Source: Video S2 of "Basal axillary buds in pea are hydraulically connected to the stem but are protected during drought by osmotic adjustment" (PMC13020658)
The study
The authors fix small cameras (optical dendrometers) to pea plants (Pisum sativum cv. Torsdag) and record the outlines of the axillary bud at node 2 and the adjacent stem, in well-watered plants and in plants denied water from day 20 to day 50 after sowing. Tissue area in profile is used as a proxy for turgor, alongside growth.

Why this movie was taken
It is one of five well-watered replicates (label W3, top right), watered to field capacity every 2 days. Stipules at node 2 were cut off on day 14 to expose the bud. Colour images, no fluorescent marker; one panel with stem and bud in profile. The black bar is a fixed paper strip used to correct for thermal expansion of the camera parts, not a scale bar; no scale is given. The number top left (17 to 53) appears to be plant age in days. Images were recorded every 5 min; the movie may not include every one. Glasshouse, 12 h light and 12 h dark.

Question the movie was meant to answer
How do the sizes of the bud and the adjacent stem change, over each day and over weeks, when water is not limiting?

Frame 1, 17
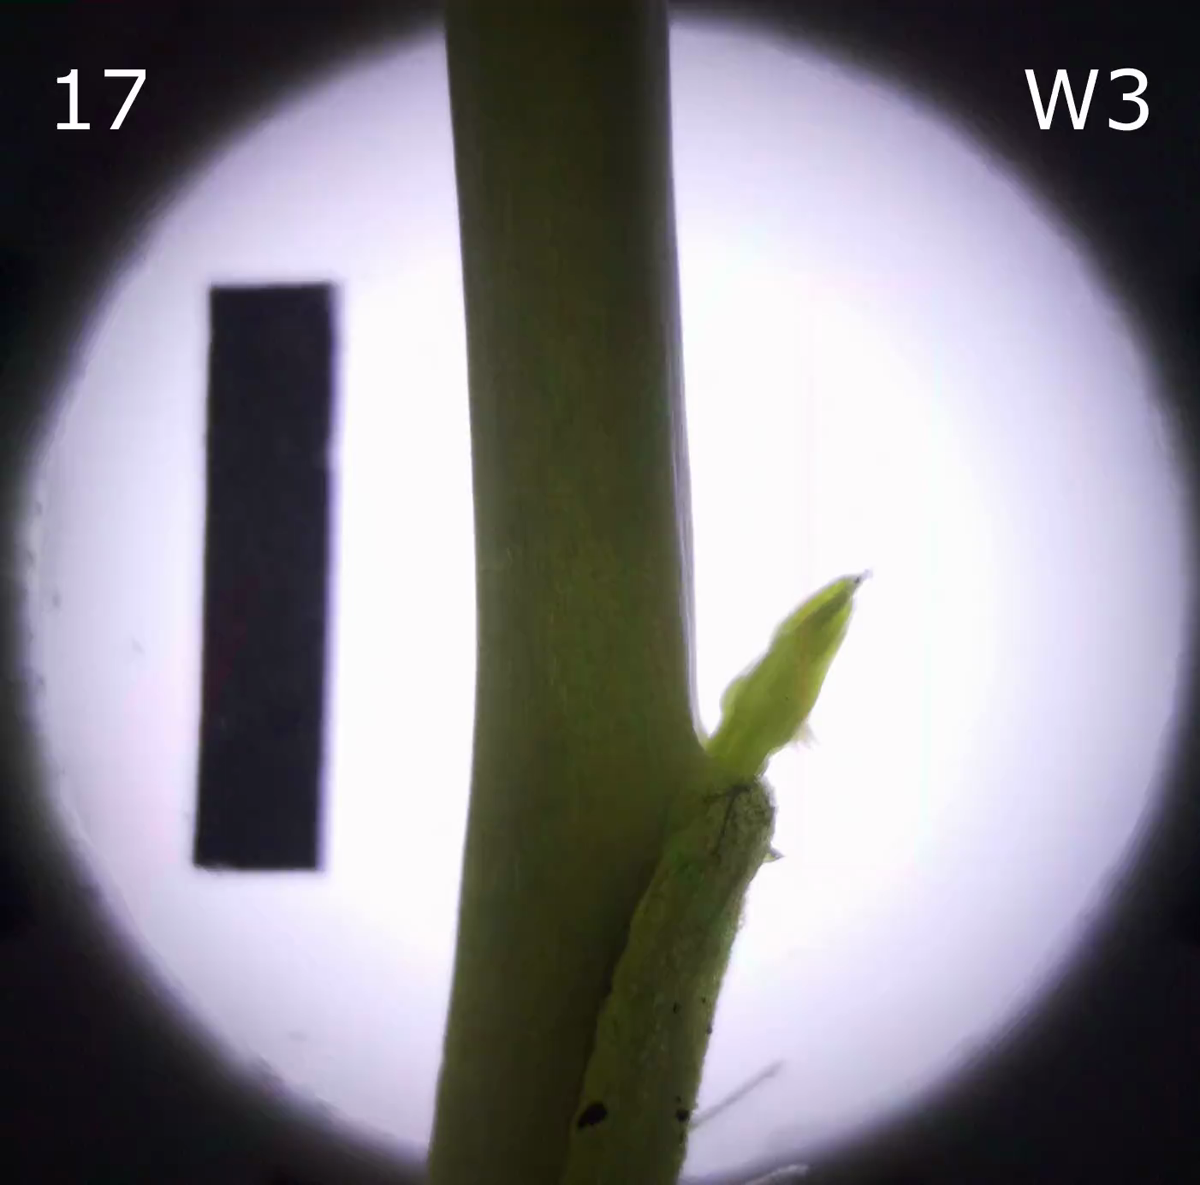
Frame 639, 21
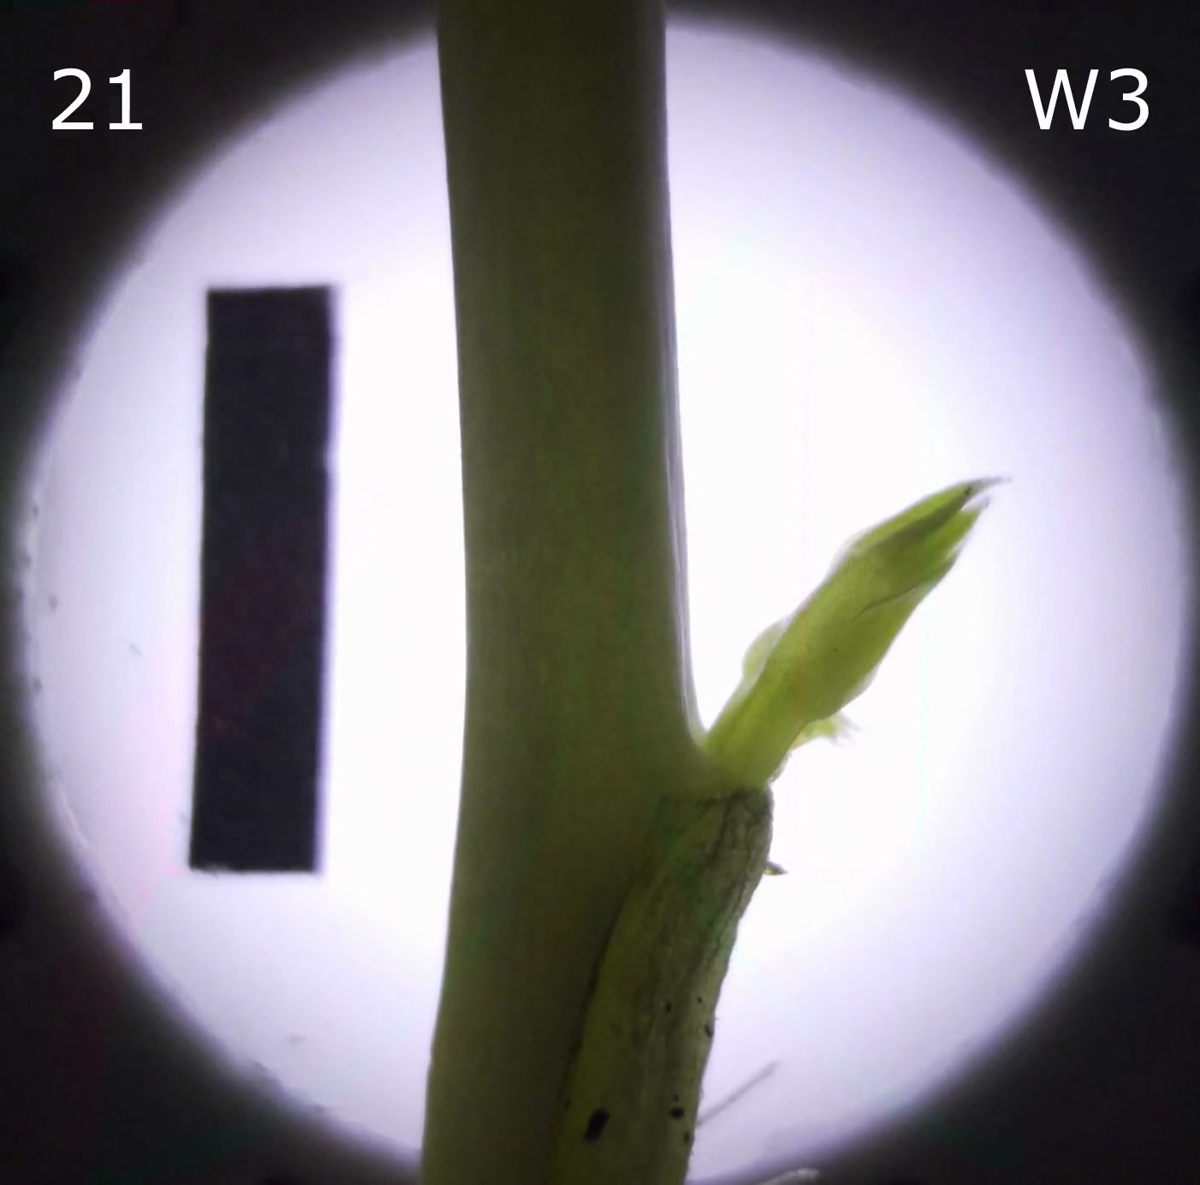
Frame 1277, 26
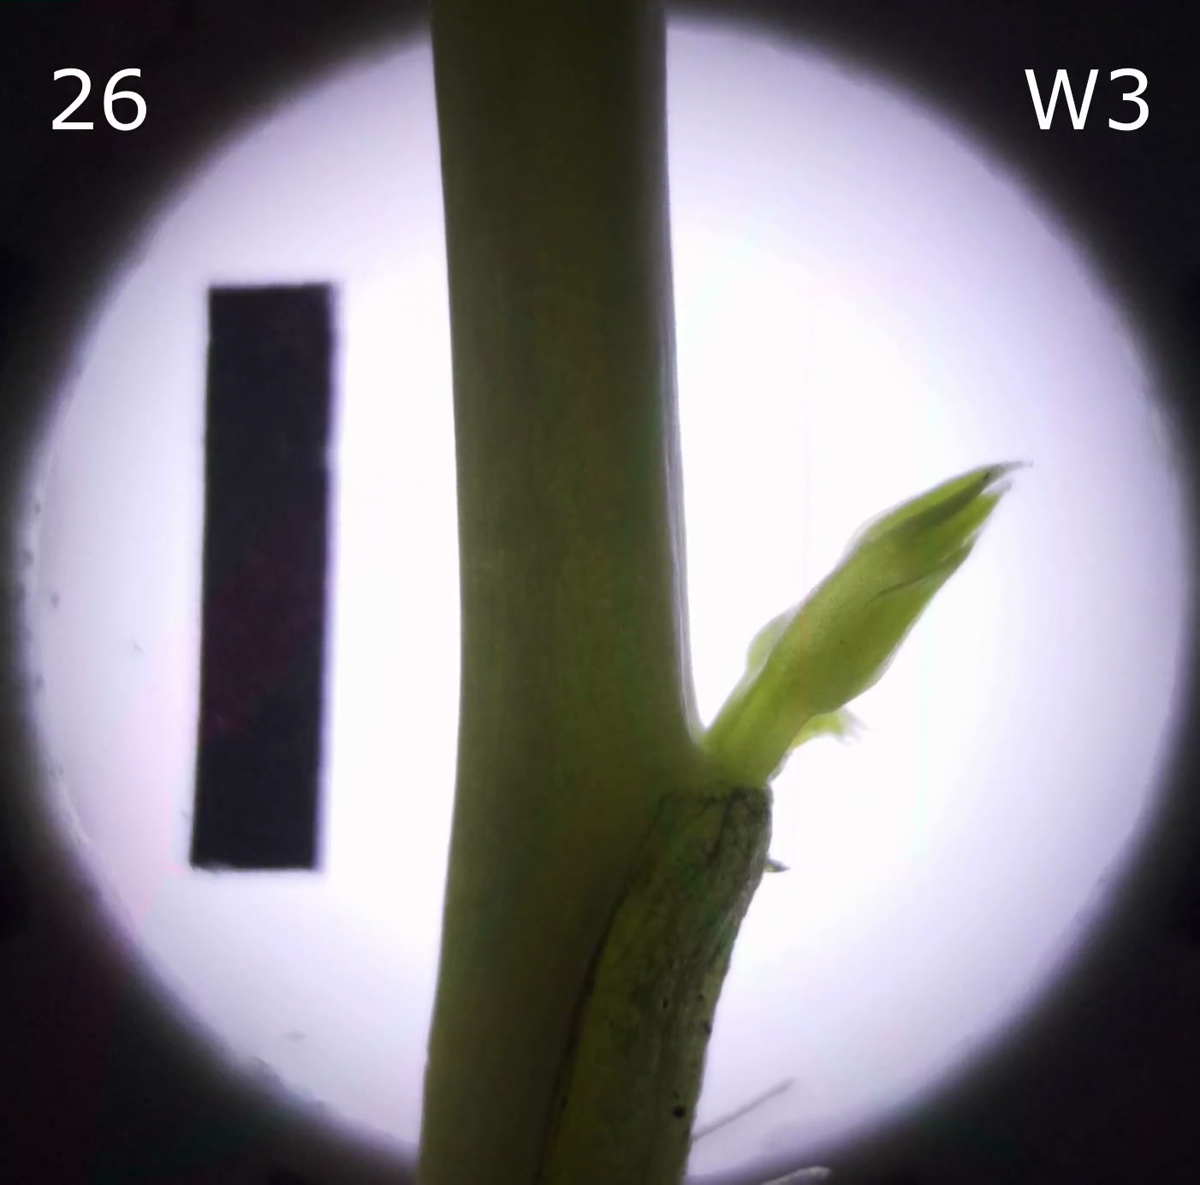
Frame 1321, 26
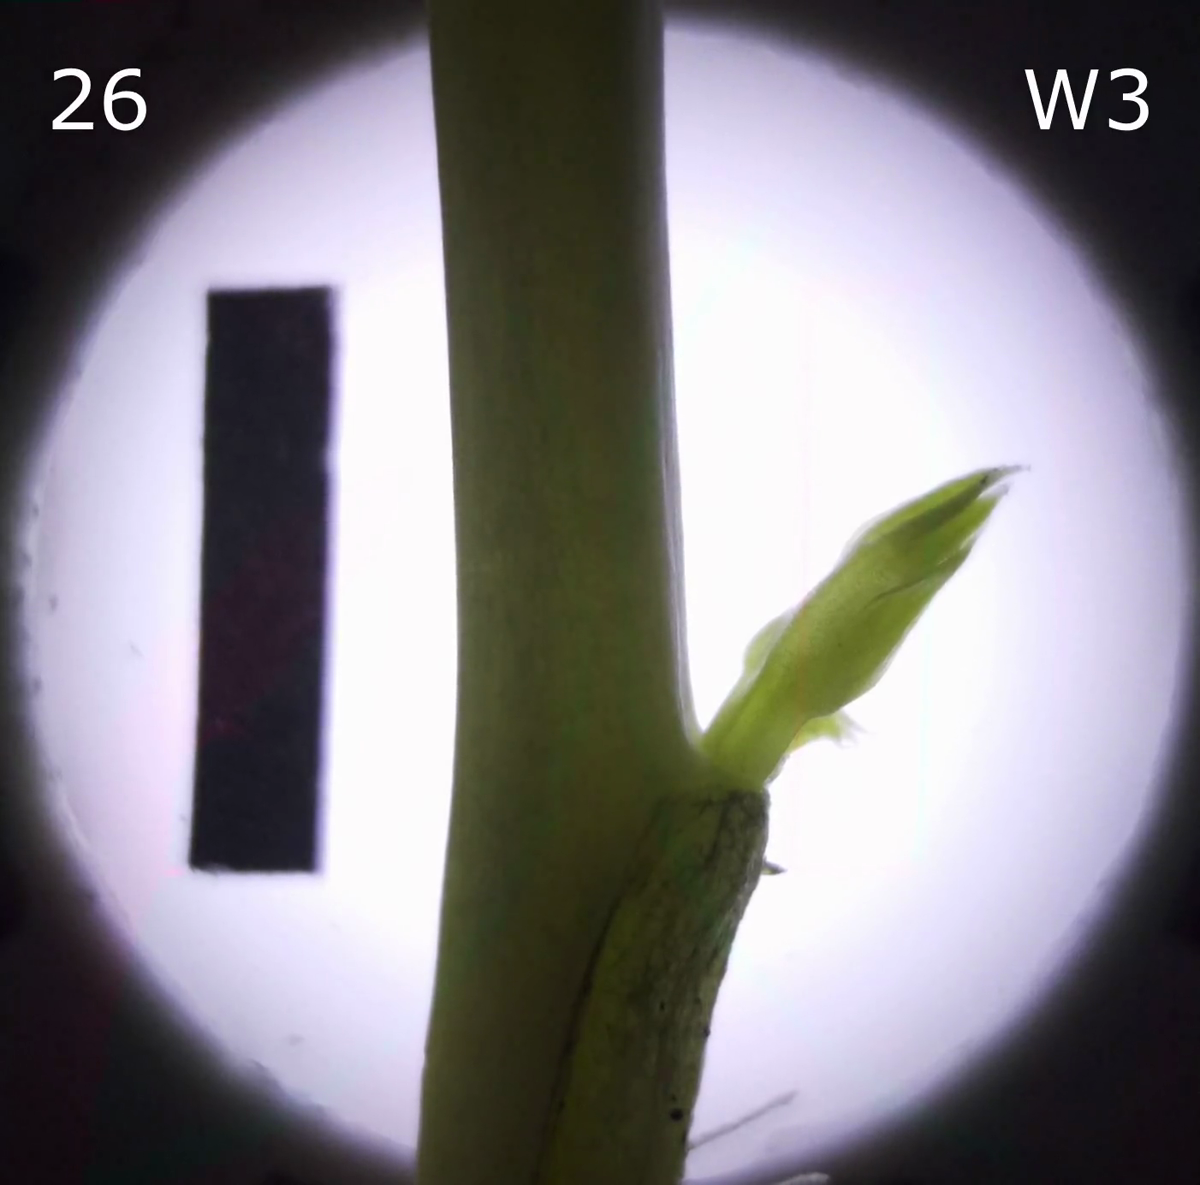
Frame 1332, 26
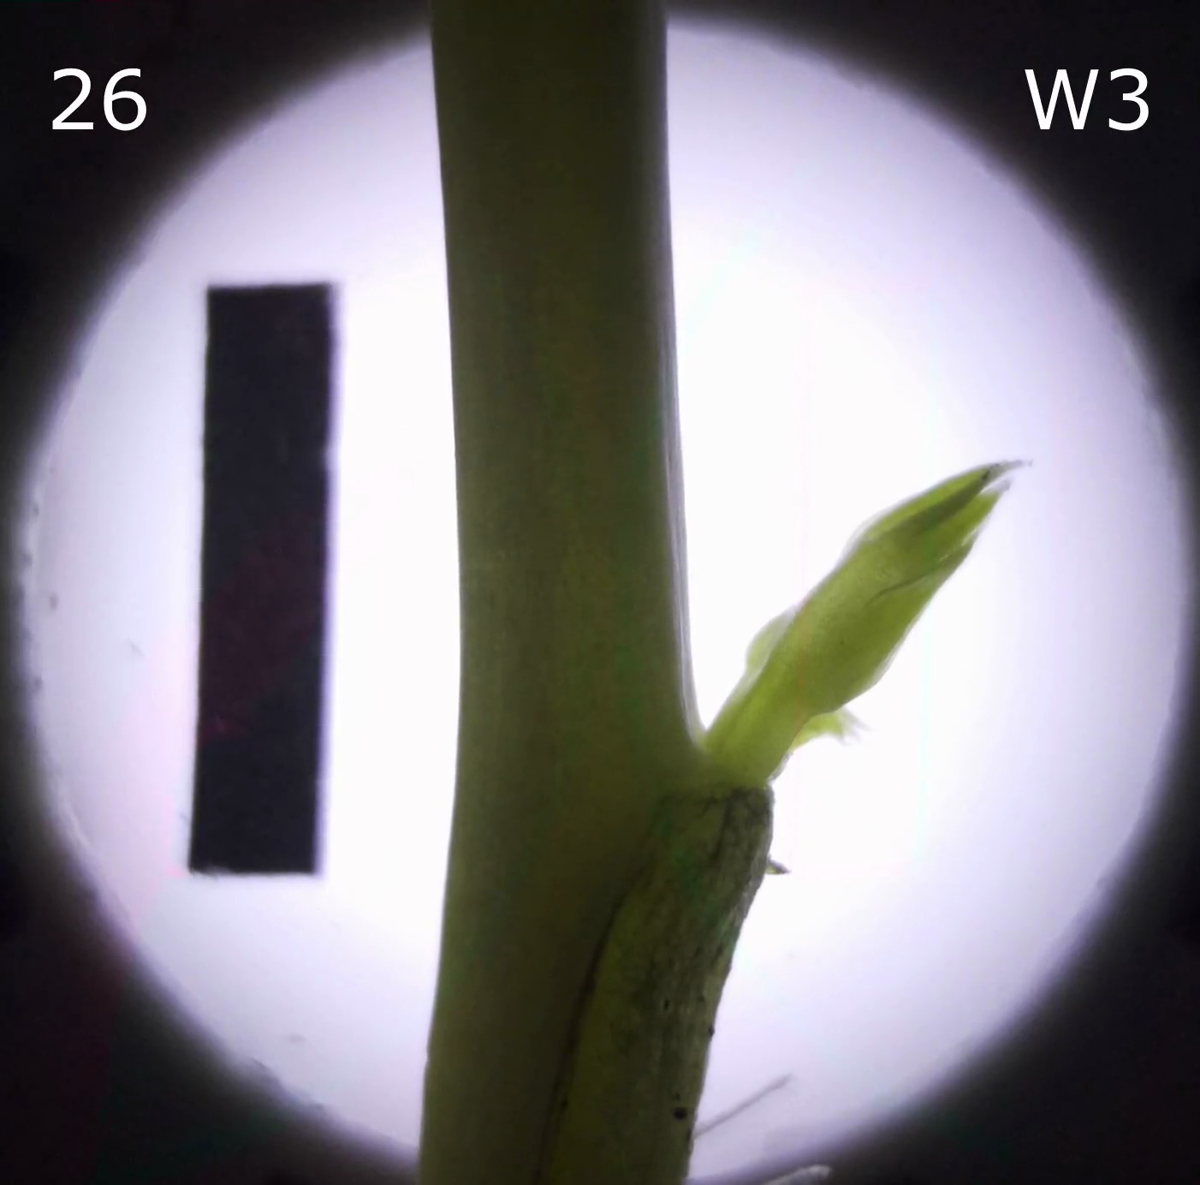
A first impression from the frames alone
Bud lengthens by about 60% in the first day filmed, then stays plump and static for days. The bud is small and closed at frame 1, about 1.6-1.7 times as long by frame 145, and almost unchanged from frame 290 to 725. The gain is kept, so irreversible expansion is more likely than swelling. A burst followed by a pause with water supplied suggests dormancy is re-imposed after a first release. The burst also starts with the recording, three days after stipule removal. Inference: handling, the humid or lit camera housing, or a delayed response to cutting may have triggered it. In part it could be the bud swinging into the image plane.

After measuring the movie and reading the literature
Exposed pea bud surges briefly, then pauses
Soon after the leaf-like flaps covering it were cut away, this pea side bud more than doubled in outline area in about a day and then paused for about five days; three of seven other plants measured grew by 48 to 126% and then slowed, four grew by 11% or less, and the paper's own Figure 1 already plots the curve.

What cannot be tested comes first: no plant kept its stipules, none was filmed without a camera housing, and there is no second view and no molecular marker. The movies show growth and a pause; they do not show the cause or a dormant state.

The growth is real. W3 lengthens 1.60-fold by frame 145 and 1.67-fold by frame 289, widens about 1.4-fold, and its outline area rises about 2.3-fold; area then changes by under 1% to frame 721. In W3 the base and stem stay still and no splice is present. Width growing with length, and the gain being kept, argue against rotation and swelling, though W3's angle drifts by 6 degrees.

A burst occurs in 4 of 8 movies measured: W3, W4, W2 and W1 gain 133, 126, 61 and 48%. Three of the four then pause for days; W2 steps up again soon. D3 and W5 gain 11 and 7%, D4 and D1 about nothing, so the script does not create growth.

The timing needs correcting. The overlay begins at 17, but matching two later steps to Fig. 1b puts the first frame at plant age about 15 days: about one day after stipule removal, not three. The authors state that excision itself induced up to 20% bud growth in 18 hours, and began analysis the next day for that reason. Fig. 1b then shows W3 climbing to about +148% and going flat. So the observation is plotted and a likely trigger is named. That the larger bursts are the same response is inference; half the measured buds scarcely responded, and W4 responded late.

Re-imposed dormancy is plausible but untested. Early release separate from sustained growth is known in pea node-2 buds (PMC10231355), and a reversible transition stage is in review (PMC9643854). A housing effect cannot be separated from excision, but is not sufficient alone.

Two by-products are only suggestive. All four bursts are in watered plants although watering was the same until day 20: p = 0.048 with two D plants read from the figure, about 0.14 on measured movies alone, and post hoc either way. And bursts in W1-W3, with six later steps, peak in late light, but those steps come from four plants on four days, W4's first burst does not fit, and later events scatter.

Verdict: real, repeated in half the movies, already in the source figure; low interest.

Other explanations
1. Rotation into the image plane: unlikely as main cause (under 5%). Mid-width rises 40%, and folds and tip visibly open. Against: W3's in-plane angle does drift from 53 to 47 degrees, so a small share is possible; W1 and W2 grow without any such drift. No second view exists.
2. Reversible swelling: rejected (under 3%). The gain is kept for weeks; daily swings of non-growing buds are about 1.5-3% peak to trough.
3. Handling or camera housing as trigger or co-trigger: 20%. Installation nearly coincides with excision, so the two cannot be separated; housing alone is not sufficient, since 4 of 8 instrumented buds gained 11% or less.
4. Bud already growing, or a plant or batch difference: 20-25%. All four bursts are in W plants although both groups were watered alike until day 20. Fisher 4/5 v 0/5 gives two-sided p = 0.048, but it is post hoc and takes D2 and D5 from Fig. 1b; on measured movies alone, 4/5 v 0/3, hand calculation gives p about 0.14. The group difference is therefore suggestive only.
5. Splice, drift or magnification: rejected for W3.

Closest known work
PMC13020658 (source, opened): same plants, same curve in Fig. 1b; excision-induced growth stated, though as up to 20%. Nothing in the main observation is left as new.
PMC10231355 (nearest other paper; opened, passages): node-2 pea buds grow within 2 h of decapitation, and an early release stage is separated from sustained growth. Same species and bud; decapitation, not stipule removal; no multi-day pause in the passages read.
PMC9643854 (opened, passages): review of a 'transition stage' from which buds grow or become dormant depending on sugar; cites defoliation inhibiting outgrowth in decapitated pea, the opposite sign to removal promoting growth.
PMC5335751 (opened, passages): pea node-2 bud transcripts over 170 min; no burst and pause.
PMC5440562 (not opened; abstract opening only): carbon-starvation signature of bud dormancy.

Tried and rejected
A first parallel segmentation script returned nothing and was rewritten with cropping. Swelling, drift and splice were tested and rejected; rotation is limited to a small share. Stem-width detrending was too noisy to set dawn and dusk, so non-growing bud area was used. Events after about frame 1450 were not used for timing: area jumps are visible, for example D3 near frame 2200. The overlay day was not used as plant age because it disagrees by about 2 days with Fig. 1b.

